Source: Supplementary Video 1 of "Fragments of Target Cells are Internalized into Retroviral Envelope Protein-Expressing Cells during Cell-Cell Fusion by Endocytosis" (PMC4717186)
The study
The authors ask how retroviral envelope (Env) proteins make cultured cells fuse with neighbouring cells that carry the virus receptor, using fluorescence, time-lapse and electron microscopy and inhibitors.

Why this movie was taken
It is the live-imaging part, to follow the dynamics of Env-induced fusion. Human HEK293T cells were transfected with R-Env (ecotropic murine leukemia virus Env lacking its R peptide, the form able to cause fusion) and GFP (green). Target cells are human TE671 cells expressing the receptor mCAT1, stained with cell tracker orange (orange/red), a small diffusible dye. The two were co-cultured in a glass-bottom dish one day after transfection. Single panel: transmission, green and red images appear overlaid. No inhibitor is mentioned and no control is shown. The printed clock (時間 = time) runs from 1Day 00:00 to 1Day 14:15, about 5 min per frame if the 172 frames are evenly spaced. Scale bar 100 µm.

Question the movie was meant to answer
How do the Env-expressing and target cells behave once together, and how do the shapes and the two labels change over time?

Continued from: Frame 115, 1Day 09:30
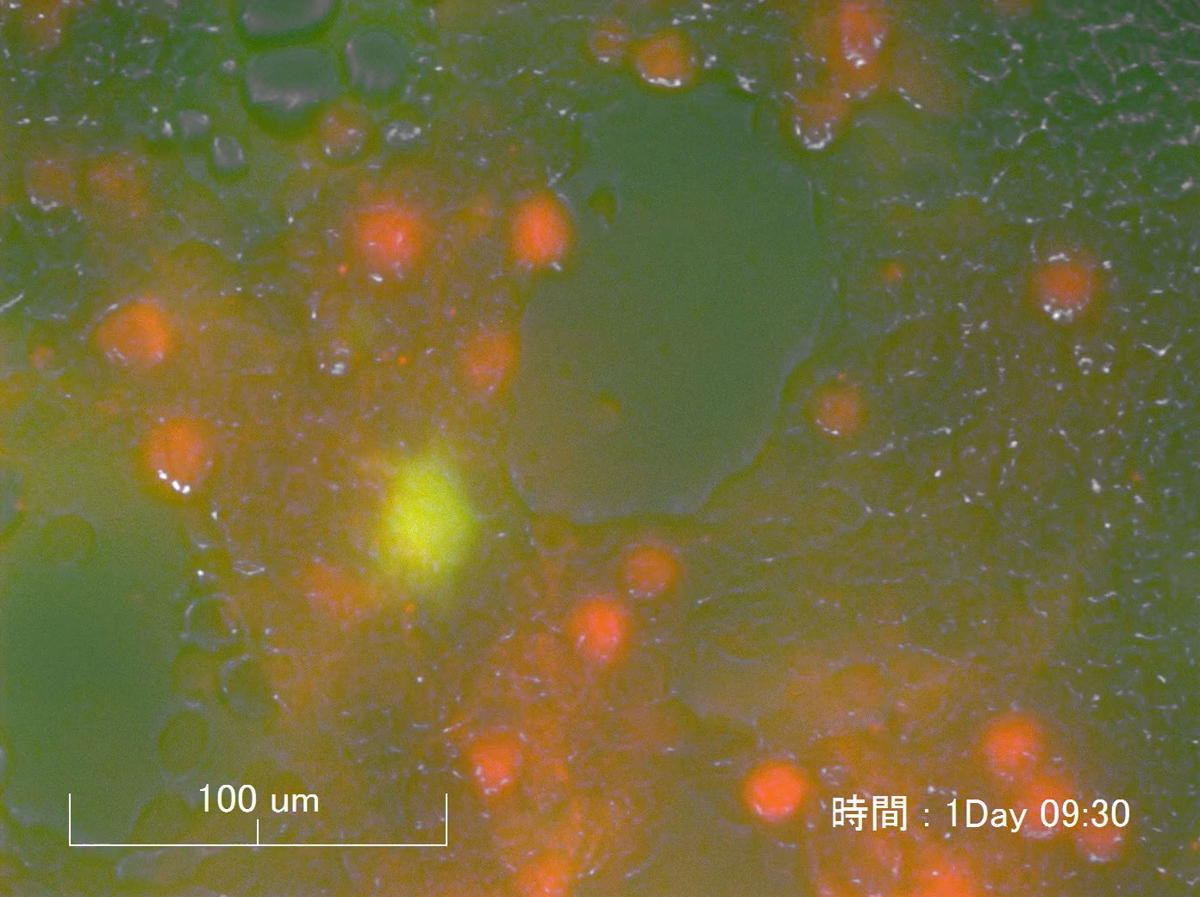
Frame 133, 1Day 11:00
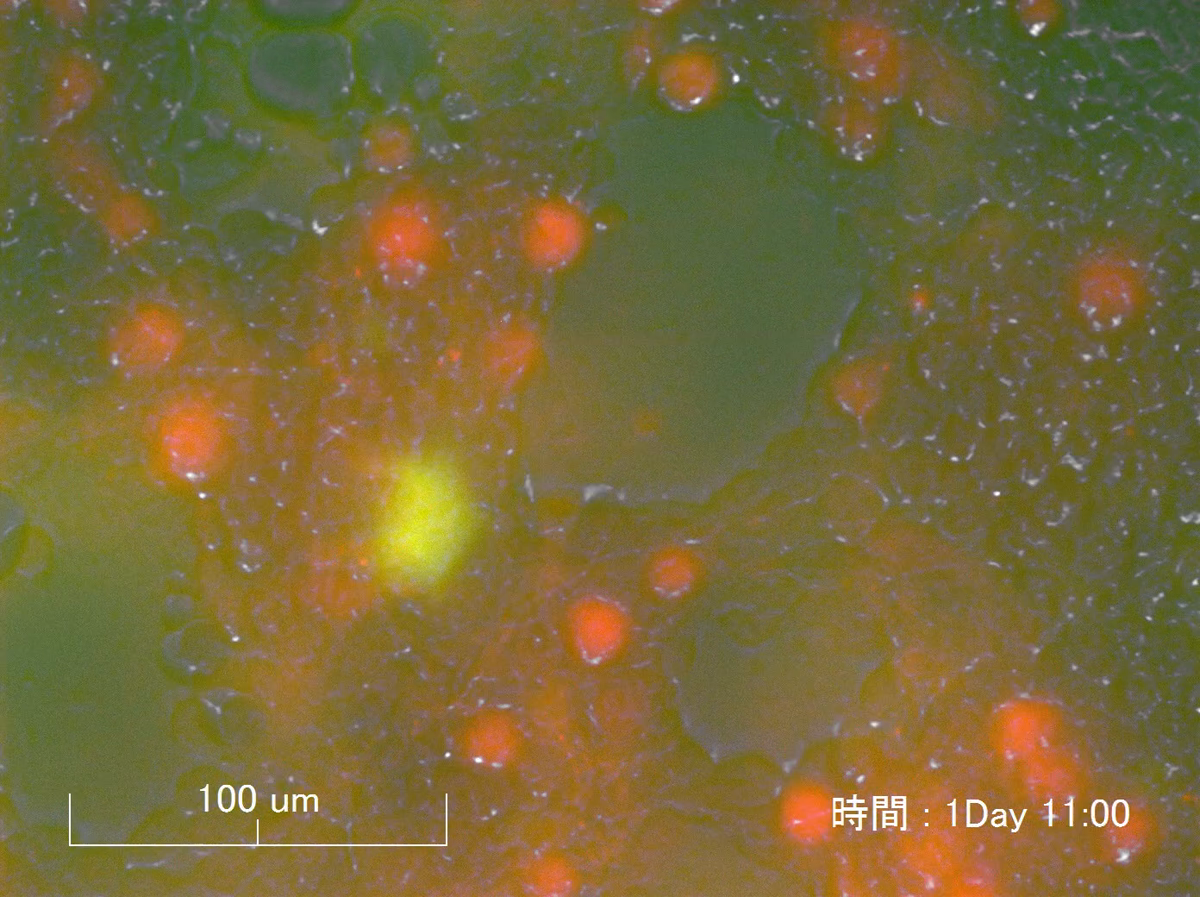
The layer is now opening under tension beside the lower-right margin, while the targets show no new two-way content exchange. From about 10:00 the margin's curved edge sharpens and a smooth, tracker-poor area widens behind it, reaching roughly 50–60 µm across by 11:00. The tracker-bearing material there thins and shifts to its far side. Its displacement suggests that contractile cells, or a syncytium already formed, are pulling back from a weakly attached spot. A very thin fused sheet spreading there would look similar. The fine stretch lines fade where the area opens, as expected if strain is released.

The target beside the central smooth area becomes angular and pointed, probably through adhesion to the pulled layer, but keeps its tracker. The paired targets stay round and separate.

The target beside the label-poor compartments recovers only part of its tracker, to roughly 60% of its level before it dimmed. Focus therefore explains some of the loss, while leakage or a small pore could account for the rest. The merged cell loses its points and becomes oval again, keeping both labels.

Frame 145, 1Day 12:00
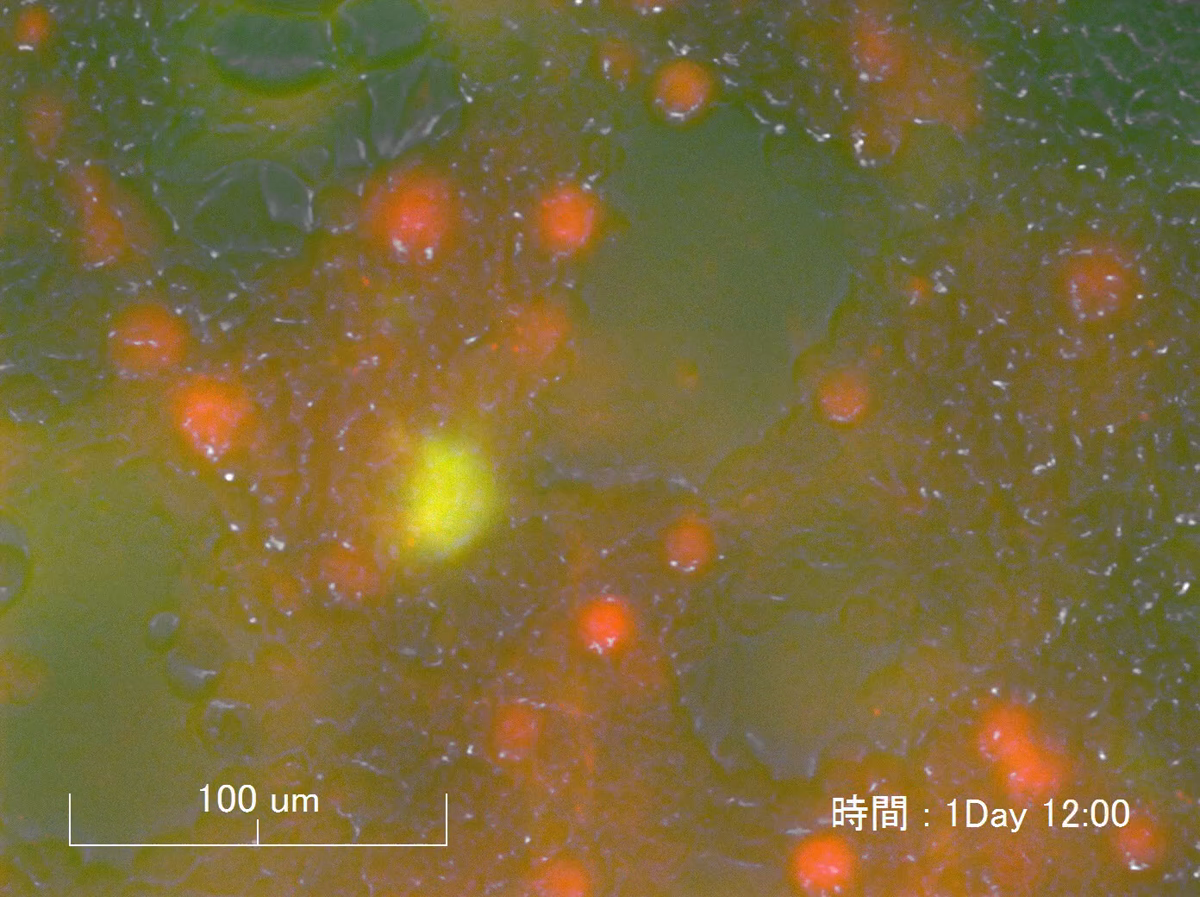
A target at the upper right edge of the field collapses abruptly, the sharpest loss in this hour. It is round and tracker-rich at 11:30, a small remnant at 11:35 and almost gone by 11:40. Absorption after a pore opened would fit that speed, but no GFP entry is seen first and the cell is partly cut off, so detachment or lysis is equally possible. No target shows the two-way exchange that proved fusion at 03:15 and 06:45.

Other changes are partial. Below the paired targets, one round cell loses about two-fifths of its tracker excess between 11:40 and 12:00 but remains as a smaller patch; a focus change would explain this as well as dye loss. Beside two upper-right targets, a flat tracker-bearing patch strengthens while both round bodies stay outlined, so tracker there may lie in a spread cell or be passing from one of them.

The label-poor compartments enlarge after about 11:20 and gain fine-ridged walls, suggesting stretched membrane around fluid. The small target beside them is lost by about 11:30, through fusion, displacement or overlap.

The lower-right opening does not keep growing: texture and stretch lines return along its upper side, so strain release was at most temporary. The angular target beside the central smooth area rounds up again, and the merged cell keeps both labels.

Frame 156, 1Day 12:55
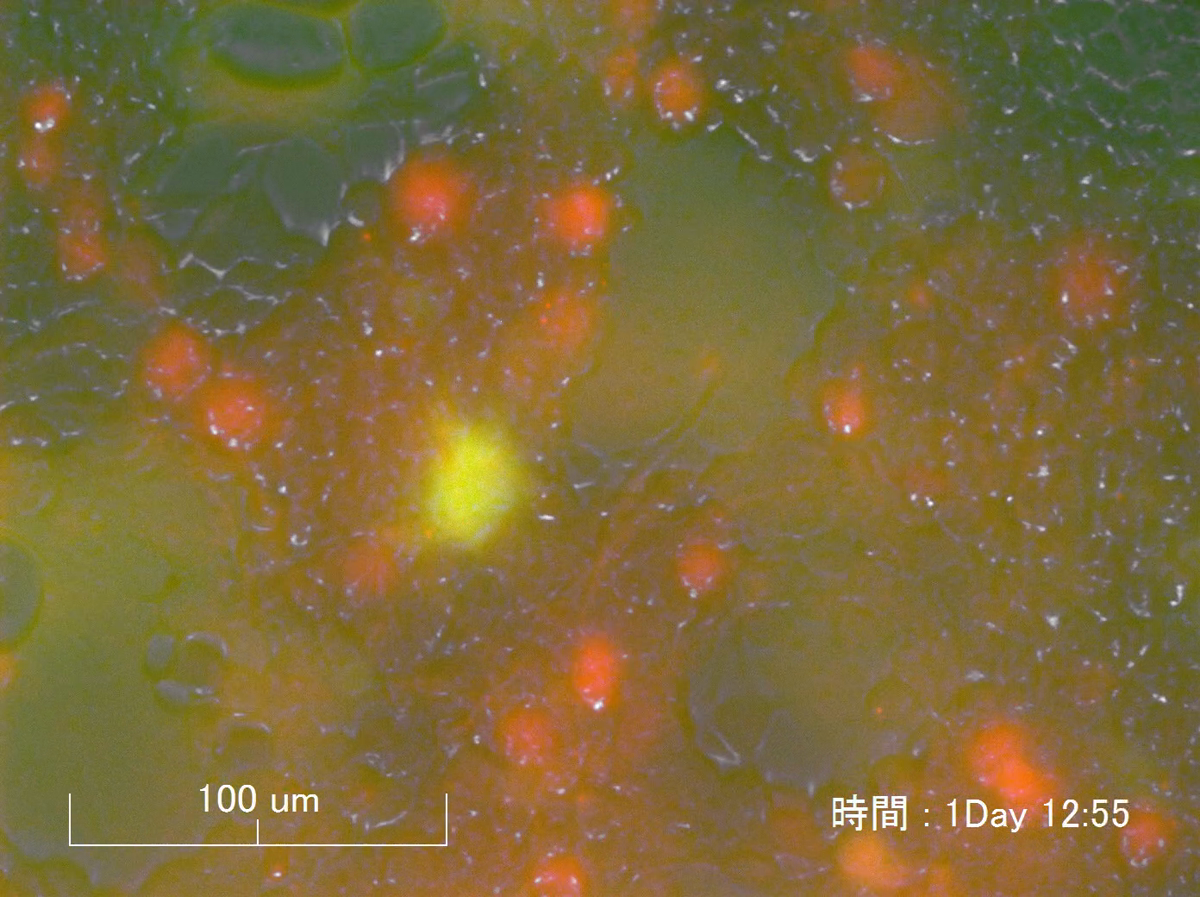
A bright target near the bottom edge, left of the tracker-rich pair, is the best new fusion candidate. It stays sharp and round until 12:30, blurs at 12:35, and by 12:50 is a paler, broader body with more GFP and less tracker. A pore wide enough for GFP, followed by loss of the rounded cortex, would fit; no partner visibly changes in return, so flattening over GFP-bearing cells remains possible.

The smooth central area, tracker-poor for hours, is now filling with both labels. Tracker rises steadily across its middle and lower part, with a smaller rise in GFP, over roughly an hour, and then approaches a plateau. Cytoplasm moving in a thin cellular sheet, perhaps from a fused neighbour, would carry both; glow from labelled cells above or below the focus is the main alternative. Long, straight processes or folds extend into the area from about 12:30, which modestly favours a sheet over bare glass.

The brighter paired target elongates and moves roughly 10–15 µm from its neighbour without visible GFP entry. The patch below them stays round and recovers little brightness, while one upper-right target becomes more sharply rounded, so neither was a complete fusion. The merged cell still keeps both labels.

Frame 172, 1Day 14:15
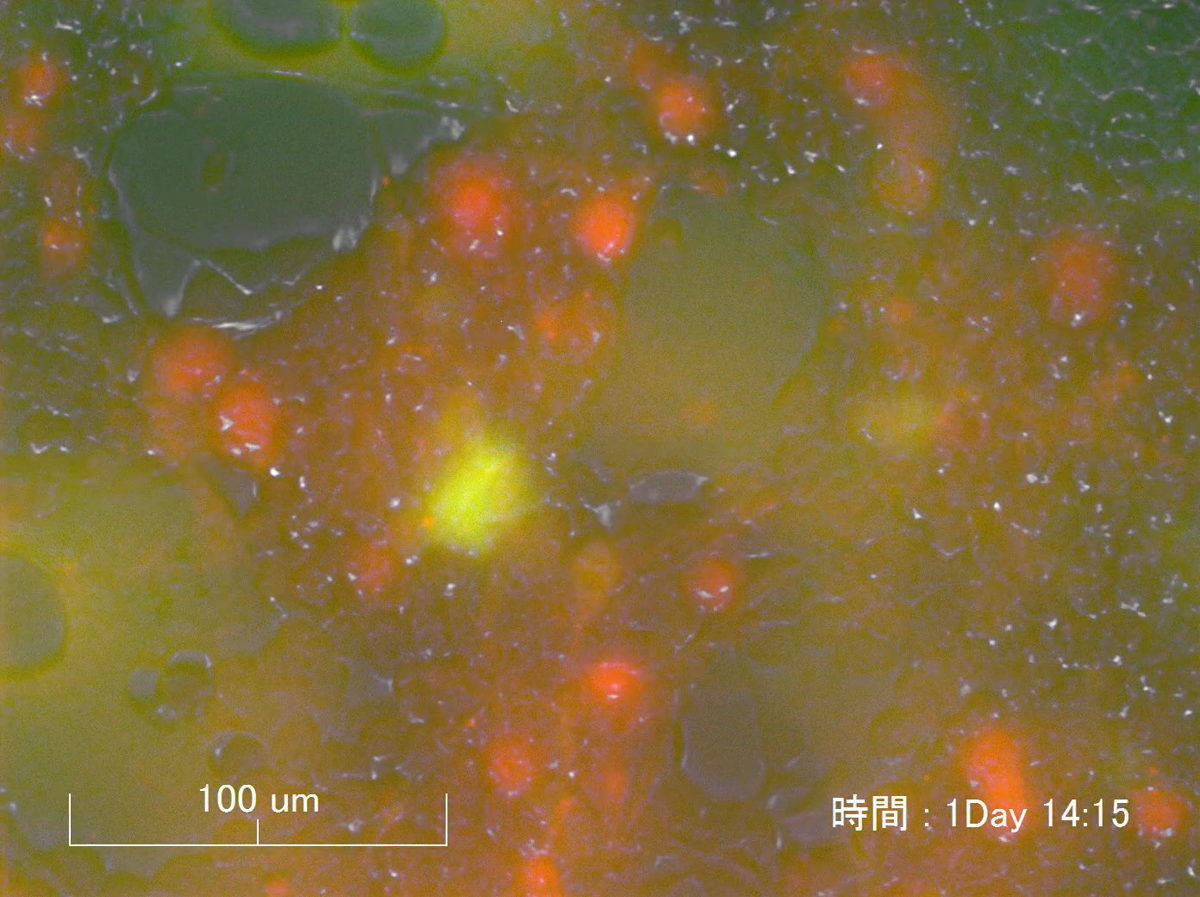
A target at the right edge of the central smooth area now gives another good fusion candidate. It stays compact until 13:10, dims by 13:20 and flattens by 13:35. By 13:50 a GFP-rich patch lies there, with tracker along its far side. A pore wide enough for GFP, followed by loss of the rounded cortex, would fit. The GFP rises over about 20 minutes, more slowly than at 03:15 or 06:45, and a GFP-bearing cell moving over a flattening target is still possible. The pale target at the bottom edge fades into the layer by 13:35, which strengthens its case for absorption.

The smooth, GFP-bearing area at the left edge gains tracker and some GFP, while the central one has reached a plateau. Such large areas filling with dye would fit syncytia fed by neighbouring fused cells, though out-of-focus signal may contribute.

Among the label-poor compartments, the largest group loses most of its internal walls between 13:20 and 14:15, leaving one space about 70 µm wide. The partitions probably ruptured or retracted, either joining fluid-filled vacuoles or opening a hole in a stretched sheet. Two compartments at the upper edge stay intact.

The merged cell keeps both labels, and many targets, including the paired ones, remain compact and separate. Fusion here is therefore asynchronous and incomplete after 14 hours, perhaps limited by contact, Env level or receptor level.

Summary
R-Env on GFP-bearing HEK293T cells should bind mCAT1 on TE671 targets and refold to open a pore; the movie shows the consequences, not the proteins. Most targets stayed round for hours on the crowded layer, but single targets fused at scattered times. At 00:40 one gained GFP and lost tracker, then vanished beside a smooth GFP-containing area. At 01:20–01:35 another probably merged with a compact GFP-rich cell. That same GFP-rich cell fused unmistakably with targets at 03:15 and 06:45: GFP entered each while it was still round and fell in the partner, then the target was drawn in and absorbed. Its labels were nearly evenly blended by 07:20 and it kept both to the end.

Tracker meanwhile spread through the layer from about 03:30, and two large smooth areas filled with tracker and some GFP after about 10:00–11:40. Further candidates followed at 11:30–11:40, 12:30–13:35 and 13:10–13:50. The layer also stretched, formed sharp-edged openings and developed label-poor compartments. Many targets remained separate at 14:15, so fusion was asynchronous and incomplete.

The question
The movie answers it largely for behaviour. Env-expressing and target cells coexist for hours, then individual pairs fuse quickly. The frames at 03:10–03:25 and 06:40–07:00 show this best: GFP enters the still-round target within one five-minute interval, and the target is absorbed 10–15 minutes later. The product is compact, changing between oval and angular.

Elsewhere, targets blur, flatten and lose their rims as tracker spreads (04:50, 08:35, 14:15), but several regained their outlines, so flattening alone does not prove fusion. Overlap, focus drift, dye leakage and gap junctions limit counting. Without an Env-negative or receptor-negative control, the movie cannot attribute these events to Env.

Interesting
1. Content exchange precedes shape collapse at 03:15 and 06:45, and probably at 00:40. Pore opening and body merging may be separate steps, the second perhaps needing cortical remodelling. I am confident of the order, though the five-minute interval hides its detail. Faster confocal imaging with a membrane marker, with and without actin or myosin inhibitors, would test it.

2. One GFP-rich cell takes in two targets, probably three, by 07:00, yet shows no clear fusion in the next seven hours and stays distinct amid a tracker-rich layer. High Env expression may have made it the most active partner, and later its Env could occupy or deplete the mCAT1 it acquired, or nearby targets may simply not touch it. The sequence is clear; the cause is a guess. Surface staining for mCAT1 and Env, photobleaching its GFP and adding fresh targets would help.

3. Label-poor compartments enlarge from about 04:00, fluctuate, and the largest group loses its partitions at 13:20–14:15. They could be merging vacuoles, blisters or holes in a stretched sheet, possibly linked to syncytial stress. Their growth is clear, but their identity and any Env link are uncertain. Z-stacks with membrane and extracellular fluid dyes, compared with Env-negative cultures, would decide.

